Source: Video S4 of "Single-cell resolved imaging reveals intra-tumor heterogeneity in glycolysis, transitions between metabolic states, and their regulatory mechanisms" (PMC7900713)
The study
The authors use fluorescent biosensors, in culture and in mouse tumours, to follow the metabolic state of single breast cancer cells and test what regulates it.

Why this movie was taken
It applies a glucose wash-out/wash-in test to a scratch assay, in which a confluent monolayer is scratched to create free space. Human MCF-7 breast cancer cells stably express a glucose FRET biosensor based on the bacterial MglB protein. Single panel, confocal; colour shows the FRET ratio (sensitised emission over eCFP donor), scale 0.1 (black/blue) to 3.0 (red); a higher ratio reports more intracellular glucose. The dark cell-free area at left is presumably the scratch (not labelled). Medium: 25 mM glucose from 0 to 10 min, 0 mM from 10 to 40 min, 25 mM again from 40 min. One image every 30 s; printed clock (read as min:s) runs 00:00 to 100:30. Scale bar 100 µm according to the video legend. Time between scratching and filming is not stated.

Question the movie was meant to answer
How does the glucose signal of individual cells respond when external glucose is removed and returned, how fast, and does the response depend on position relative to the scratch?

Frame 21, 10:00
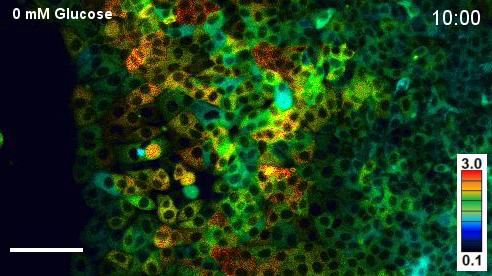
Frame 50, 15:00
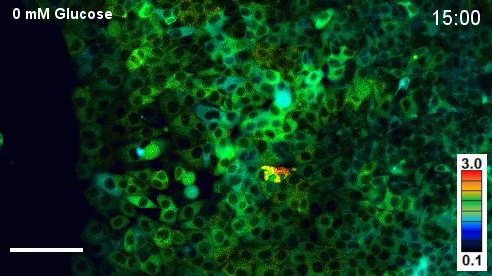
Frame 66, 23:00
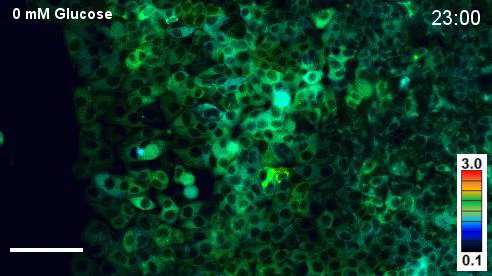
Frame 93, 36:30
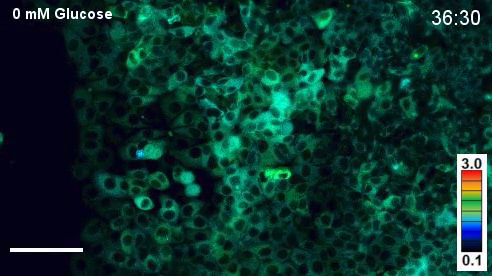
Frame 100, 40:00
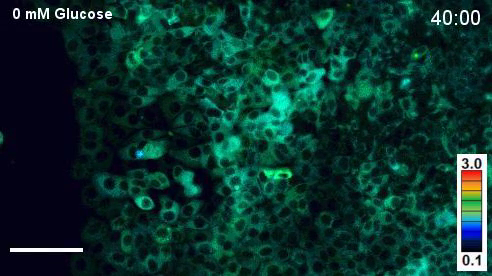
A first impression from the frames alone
Strong emptying-refilling asymmetry: glucose falls in minutes but needs most of an hour to return. Seen: cells that start high make most of their sharp fall between 10:00 and about 12:30, yet after glucose returns they climb smoothly and regain their starting ratio only near 94:00-100:30. Known: GLUT carriers work in both directions, so if carrier efflux caused the fast fall, the same carriers should refill the cell in minutes. If consumption caused it, the new balance should also settle quickly once entry resumes. Slow medium exchange explains this poorly: serial dilution normally makes wash-out the slow limb and wash-in the fast limb for a sensor that saturates. Inference: brief starvation changes the cell's set point, for example through hexokinase released from product inhibition, raised glycolytic demand, or carrier removal, and this recovers over tens of minutes. Sensor hysteresis, pH and bleaching remain possible.

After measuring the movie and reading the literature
Cells lose glucose fast but refill slowly
When glucose is removed, the glucose signal of breast cancer cells halves within about 3 to 6 minutes but needs a quarter of an hour to most of an hour to climb back; the authors' own graphs show this, part of the speed in the scratch movie rests on an unexplained jump at the medium change, and the cause was not tested.

The scratch movie does show what the first reader saw, but its strength depends on an abrupt change at the medium swap. With everything included, the glucose signal takes longer to regain half its fall than it took to lose it in 894 of 965 patches, and at least three times longer in 689; the medians are 3 min down and 15.5 min up. However, over two fifths of the fall is completed by the second image after the swap. Leaving that out and comparing at one level, refilling is the faster limb in 755 of 965 patches. The step grows with starting ratio and hardly depends on brightness, so neither rapid glucose loss nor an optical effect can be ruled out. The signal was also climbing before wash-out, at a rate approaching that of refilling, so the moment when cells regain their start is not a clean recovery time.

The sub-confluent movie gives the firmer case. It has no step at wash-out, and refilling is slower than emptying in 935 of 950 patches by the same step-excluded measure. There, 907 of 950 end below their start, and the population without any tracking drops likewise.

The cause is untested. The first reader argued that if consumption empties a cell, balance should return quickly. This does not follow: hexokinase is commonly saturated with millimolar glucose outside, so emptying exposes the full consumption rate while refilling runs on the small excess of entry over consumption. The paper plots that excess as several-fold smaller than consumption, though this is partly the same measurement restated. Blocking GAPDH shrinks emptying and lets refilling pass the start, as expected.

This arithmetic may not suffice. Models with unchanged rates seldom matched: 17 of 2348 acceptable sets resembled the scratch movie and one the sub-confluent movie; halving transport after starvation gave 402 like the latter but none like the former. A lasting change after starvation is thus possible for the sub-confluent cells, yet no experiment varied starvation length and the sensor is uncalibrated. In CHO cells, 20-30 min without glucose does alter later clearance, but by slowing it, which would not slow refilling.

The source paper plots the asymmetry in Figures 1E, 7D and S1j, without naming it in the passages read. Its consumption measure spans minutes 10 to 13, which in this movie takes in part of the step: a caution for the claim of faster consumption near the scratch. Overall, an already plotted result, firm in one movie, step-dependent in the other, with an ordinary likely explanation.

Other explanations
1. Lasting change of entry or consumption after starvation (first reader). For: in S1 907 of 950 patches end more than 0.1 below start; the untracked population shows the same, so movement does not explain it (median 2.38 before, 1.48 at end; patches above 2.2 fall from 515 of 830 to 71 of 968), and the >2.5 class is nearly flat at the end (0.001 /min). Fig 1E agrees. Mean refill under koningic acid, read by eye, is only about 0.03 /min (Fig S1h). Against: S4 median returns to or above start; only 186 of 965 patches end below. Drift, focus or a medium effect over 100 min in S1 is not excluded. About 0.3 as an addition.
2. Optical or medium artefact in the S4 step. For: scales with starting ratio (r = -0.87), is mirrored at wash-in, starts in the image at the swap, is absent at wash-out in S1, and the S4 asymmetry depends on it. Against: step barely varies with brightness (-0.61, -0.62, -0.59 by brightness third at ratio >2.5); displayed cell-free area unchanged, although the display may be background-subtracted; Fig 7D shows the same step in means of 221 cells from 3 experiments, so it is reproducible, which fits either artefact or fast glucose loss. About 0.35 as a contribution.
3. Slow medium exchange: step already present in first post-wash-in image argues against; S1 lags some minutes at wash-out; no dye. About 0.05-0.1.
4. Drift/bleaching: no steady brightness loss, but pre-wash rise approaches the refill slope in S4. It would inflate recovery, not speed the fall. Contribution about 0.3.
5. Sensor ratio convex in occupancy, exaggerating changes at high ratio: allowed in a check, uncalibrated. Contribution about 0.4.

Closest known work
PMC7900713 (source; parts opened as listed): same data, asymmetry plotted in Figs 1E, 7D, S1j, not named. Left as new: half-times for refill and the step's share of the S4 fall, i.e. re-measurement only.
PMC3052386 (passages opened), nearest other paper: CHO cells with a FRET glucose sensor; clearance is dominated by metabolism when transport is low, by efflux when GLUT1 is overexpressed; 20-30 min in zero glucose lengthens clearance half-time from 102 to 210 s. Same: a starvation of this length alters glucose handling. Differs: consumption slows, which would speed refill; CHO cells.
PMC3605549 (passages opened): hexokinase usually at Vmax with millimolar glucose outside; no starvation/refill test in passages read.
PMC4227192 (passages opened): 3T3-L1, reversible responses with 5-min glucose-free washes.
PMC6879884 (passages opened): airway cells, low glucose kept by hexokinase; no pulsed changes.

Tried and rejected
Step-excluded test in S4 came out against the claim (755 of 965 reversed). Held title frames as a cause of false speed: removed, step-included asymmetry remains. Medium background as the cause of the step: not supported by brightness. Cell movement as the cause of S1's incomplete return: 539 of 563 continuously bright patches and the untracked population still end lower. Kinetic least-squares fits were few-start, poorly converged and did not discriminate in S4 (RMSE 0.10-0.12), not used. A narrow model scan gave no up/down ratio above 2.1; a wider one found exceptions up to 4.8 and 17 S4-like, so constant rates are not excluded. Test that fall plus rise rate be constant or rise towards low ratio: fails in raw ratio, nearly holds in S4 after a convexity correction; inconclusive.

